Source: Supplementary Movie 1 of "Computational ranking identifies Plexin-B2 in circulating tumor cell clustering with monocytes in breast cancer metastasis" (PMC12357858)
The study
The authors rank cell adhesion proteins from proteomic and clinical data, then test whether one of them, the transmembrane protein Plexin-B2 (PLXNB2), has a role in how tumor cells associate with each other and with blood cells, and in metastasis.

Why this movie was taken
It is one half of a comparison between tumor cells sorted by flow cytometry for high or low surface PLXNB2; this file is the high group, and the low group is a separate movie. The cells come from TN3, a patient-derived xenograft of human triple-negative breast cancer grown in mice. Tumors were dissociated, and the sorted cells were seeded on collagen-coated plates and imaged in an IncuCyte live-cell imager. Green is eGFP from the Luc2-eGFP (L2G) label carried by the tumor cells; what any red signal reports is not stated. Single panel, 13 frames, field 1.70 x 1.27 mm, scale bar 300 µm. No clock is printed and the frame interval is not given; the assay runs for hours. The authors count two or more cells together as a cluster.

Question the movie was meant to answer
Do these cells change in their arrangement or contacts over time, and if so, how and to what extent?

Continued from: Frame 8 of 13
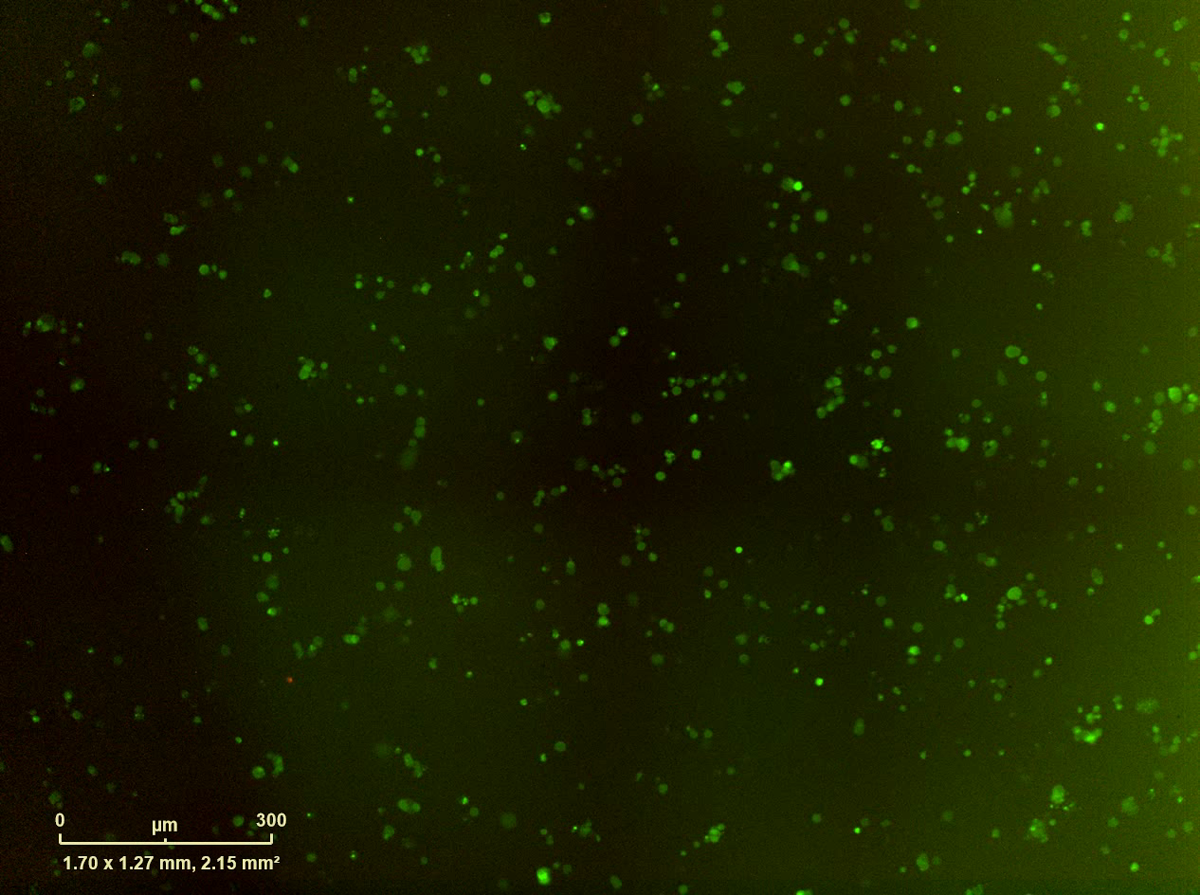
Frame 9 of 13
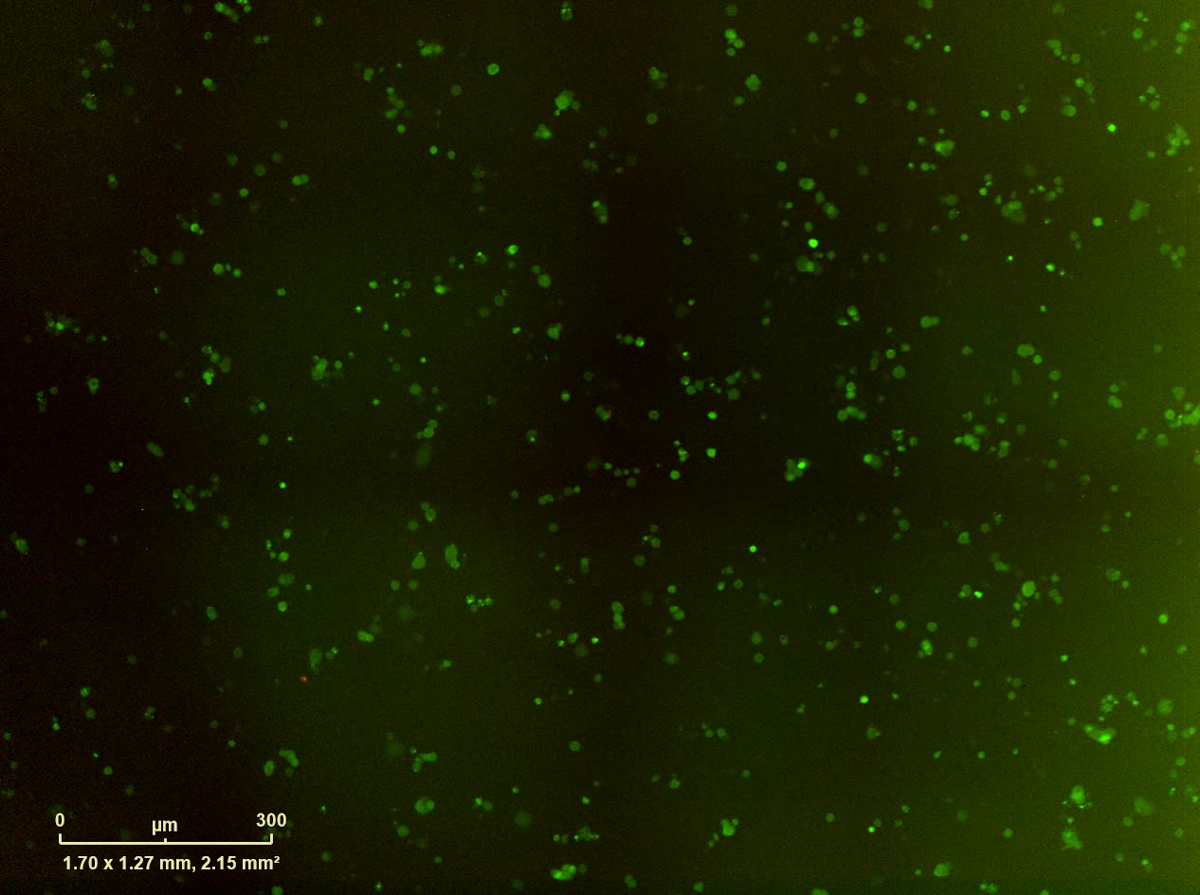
Contacts are being gained and lost at the same time, so clusters exchange cells rather than simply enlarge. Near the right edge, the large bright body noted last time now appears to lie in a continuous row with the group it was approaching, probably a completed recruitment. Just to its left, two separated cells have drawn together into a doublet, and further left again, a short row has rounded into about five cells with loose neighbours pulled against it.

Other bonds failed. The long-lived bright doublet has apparently come apart, its bright cell now lying about 80 µm away beside a different dim group. The column formed from the elongated cluster has broken into a pair above a short arch. Beside it, the very bright spiky cell is replaced by dim, small pieces with less than half its fluorescence, which suggests blebbing and death; its spikes were then probably blebs. Neighbouring cells stay equally sharp, so a focus change is unlikely. Most cells share a 20 µm shift and remain round; singles are still common.

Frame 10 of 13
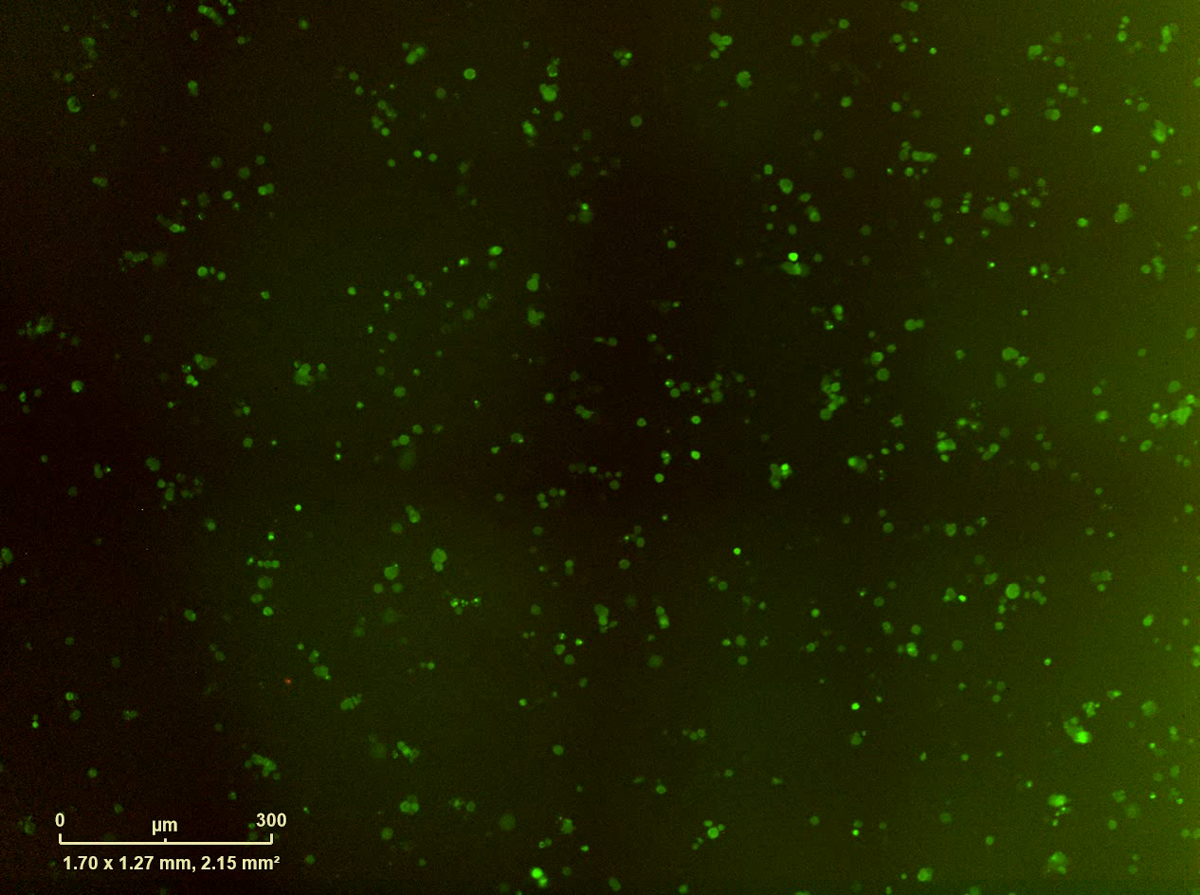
Several contacts prove reversible, so these clusters seem to turn over their bonds faster than they lock them in place. The column right of centre, which had broken into a pair above an arch, is again one continuous chain of about six or seven cells; the break was therefore a temporary gap, not a lasting split. Farther up, the very bright cell has halved its distance to the dim group and now touches it, gaining a new partner. In contrast, the doublet near the right edge that formed last interval has already separated, from about 18 to 36 µm, so that contact was weak or only passing, and a compact group above has opened into a short row.

Rejoining may reflect short-lived cadherin bonds or membrane tethers holding neighbours within reach, though drift could also bring them together. The right-edge group looks larger, but a shared shift of about 22 µm exposes more of it. Many cells stay single and round, with no clear population-wide gain.

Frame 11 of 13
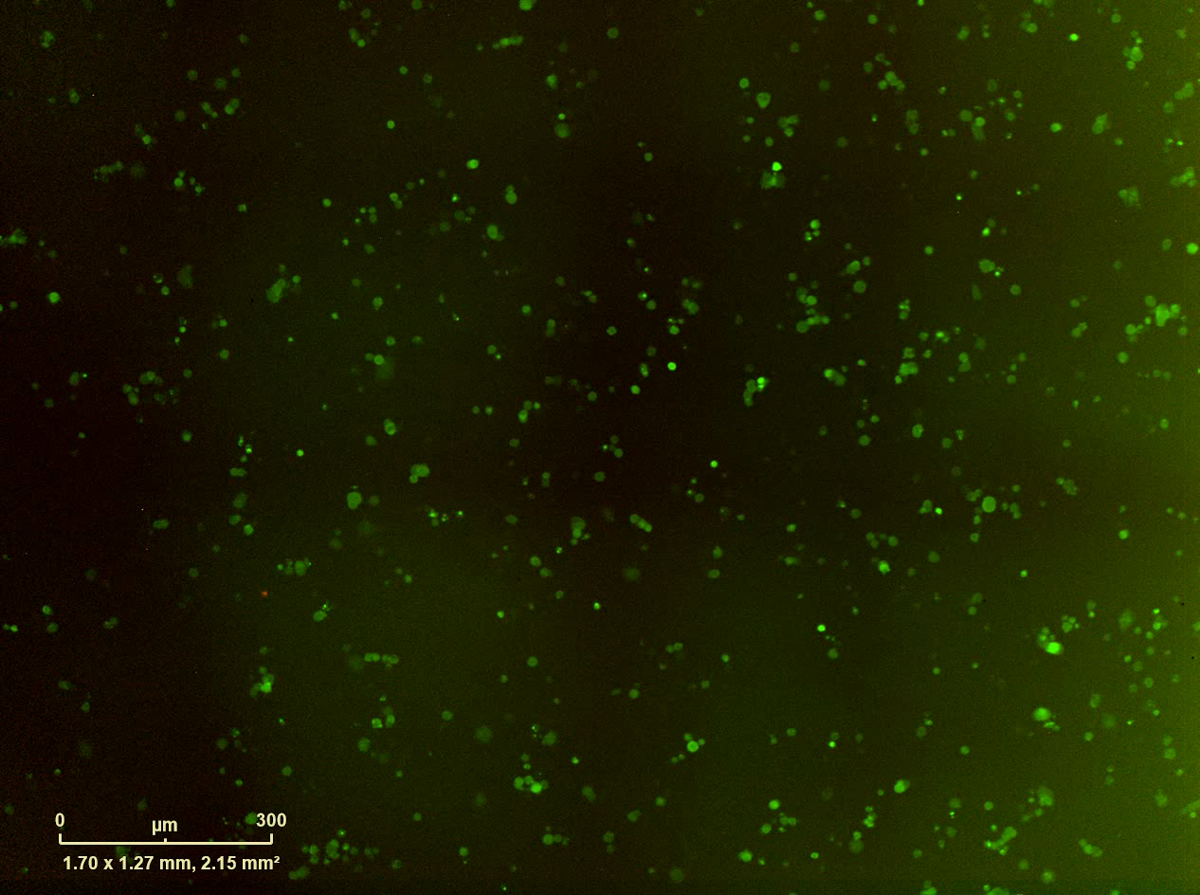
The clusters still turn over their bonds, but more of this interval's contacts hold than break. Nearly every cell shifts by about 130 µm in one direction, most likely because the plate was reimaged at an offset, so only positions relative to neighbours count, and cells entering or leaving the field are not gains or losses.

The very bright cell keeps its contact with the dim group it reached last time, so that contact has lasted beyond a passing touch, and the three-cell cluster below it, the large round cell with its satellites and the right-edge group keep much the same layout. Left of centre, a lobed cluster now forms a smoother, elongated mass, which would fit cortical tension acting through cadherin contacts. Elsewhere, a knot low on the left opens into a short row, and the rejoined column parts again into an upper pair and a lower arch, probably around one weak link.

Most cells remain round and many single, with no clear increase in clustering.

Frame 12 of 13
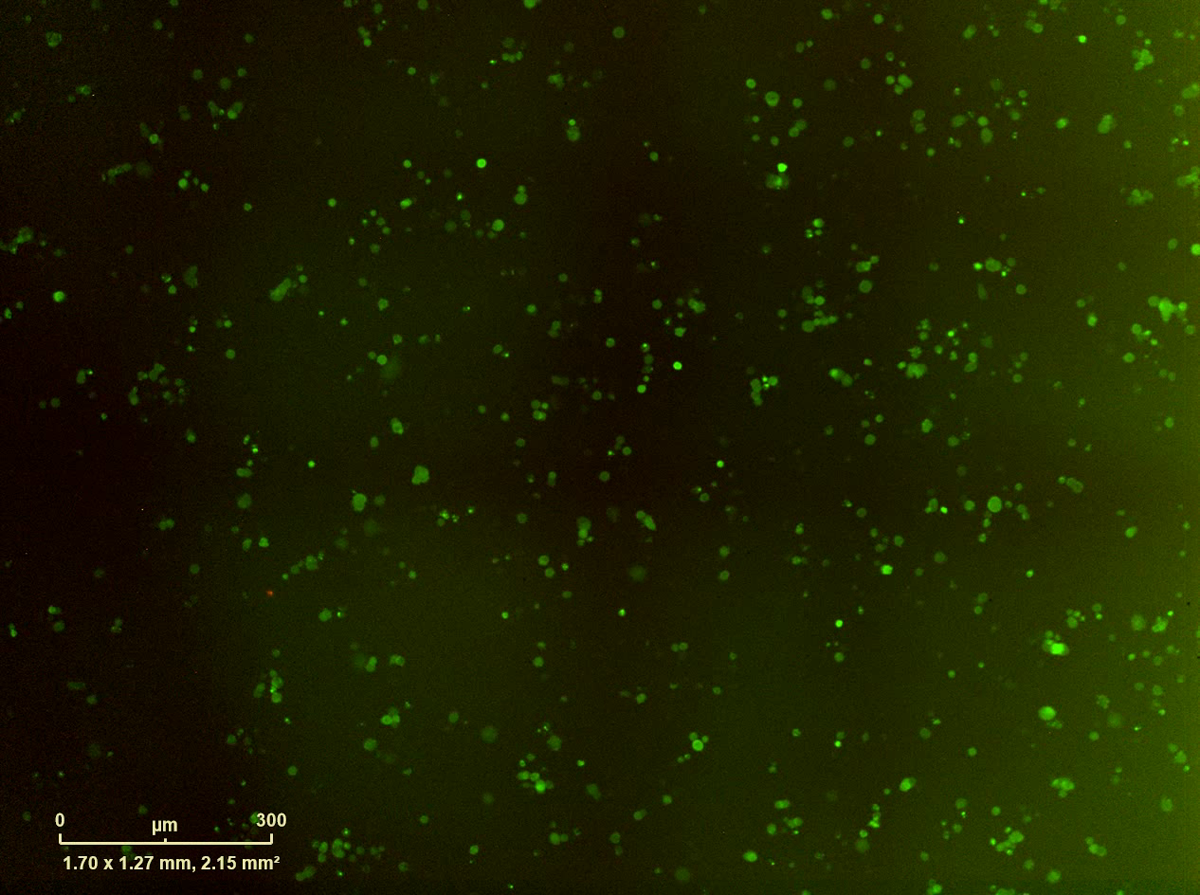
Cells are still exchanging partners, while the better-established contacts hold. The very bright cell keeps its place against the dim group for another interval, and the three-cell cluster below it and the right-edge mass keep their layouts. This supports a subset of stronger bonds, though which adhesion molecules form them is not visible.

Toward the right, a bright cell and its dim partner have left their earlier position. What appear to be the same two cells now flank the larger dim cell or cluster about 50 µm below, one on each side, so they probably joined it after giving up their own contact.

Opposite changes balance this: two compact groups near the top right have opened, as has a knot low near the centre. The parted column remains an upper pair and lower arch. Beyond a shared shift of about 8 µm, a few bright singles moved 15–30 µm, which could be drift or crawling. Most cells remain round, without clear net clustering.

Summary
Dissociated tumor cells can rebuild groups when neighbours meet, bond and pull their contacts tighter. The adhesion molecules are not labelled; adherens-junction proteins are often low in triple-negative tumors, where CD44, hyaluronan or ICAM1 can join cells instead [PMC12881594, PMC8120216, PMC8358026]. No times are given, so I use frame numbers; frame 13 repeats frame 12. In frame 1, eGFP-labelled cells lie mostly as singles, pairs and loose groups, some already touching. Through frames 1–5 about half of the cells hold position while loose cells, and at least one whole cluster, drift about 25–70 µm per frame with a shared heading, probably by flow, and groups come to lie side by side. In frames 5–7 several groups draw into compact bodies, although part of the blurring of borders proved reversible in frame 8. In frames 8–12 bonds turn over: a long-lived doublet separates, a column breaks, rejoins and breaks again, and the bright cell takes a new partner and keeps it to frame 12. Some cells fragment from about frame 8. Most cells remain round on collagen, with little sign of spreading.

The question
Partly. Contacts and arrangement do change: some neighbours compact into denser, smoother clusters (mainly frame 6), and some contacts persist over several frames. Other clusters open or exchange cells (frames 5, 6, 8–12). The extent is modest. In the area visible throughout, separate fluorescent bodies fall from about 424 to 355 by frame 6, and their mean area rises from about 227 to 263 µm²; then both stay roughly level (364 and 246 µm² in frame 12). The share of cells within 20 µm of another is 53% at first and 48% at the end, against 39% and 33% expected by chance, so there is no sustained rise in the clustered fraction. Some of the fall in bodies may be loss rather than joining, since total labelled area falls by about 7%. Measured the same way, bodies in the PLXNB2-low movie start smaller and do not grow (177 to 161 µm²), while a control-siRNA movie of the same study collapses from about 160 bodies to about 24, so strong clustering would have been detected. The high group is thus slightly more clustered, but it already differed in frame 1; one field each cannot show that PLXNB2 causes it, which needs replicates and PLXNB2 perturbation.

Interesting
First, cohesion is reversible, and compact does not always mean bonded. The column beside the knot right of centre breaks, rejoins and parts again (frames 9–11), and a large body settles among small cells in frame 4 and is gone in frame 6, leaving them where they were. I am fairly confident of the sequences, less of the cause. Early drift has a different heading in the low movie, which favours flow over migration. Faster confocal imaging with membrane and adhesion-molecule labels, with and without calcium, would test it.

Second, cells probably die within or beside clusters. The very bright spiky cell loses more than half its signal and becomes small dim pieces in frame 9 while its neighbours stay sharp, and other cells become clumps of specks from frame 8. Death could loosen contacts or lower the count of cells. Confidence is moderate; a caspase-3/7 reporter would decide.

Third, a few large round bodies, 20–25 µm across, occur. One is already alone in frames 1–3, so it need not be a cluster compacted in the dish; another formed in frame 6 when an oval group rounded up. They could be tightly compacted clusters, polyploid cells or one cell enclosing another. Confidence in their identity is low; nuclear and membrane labels with z-stacks would distinguish these.

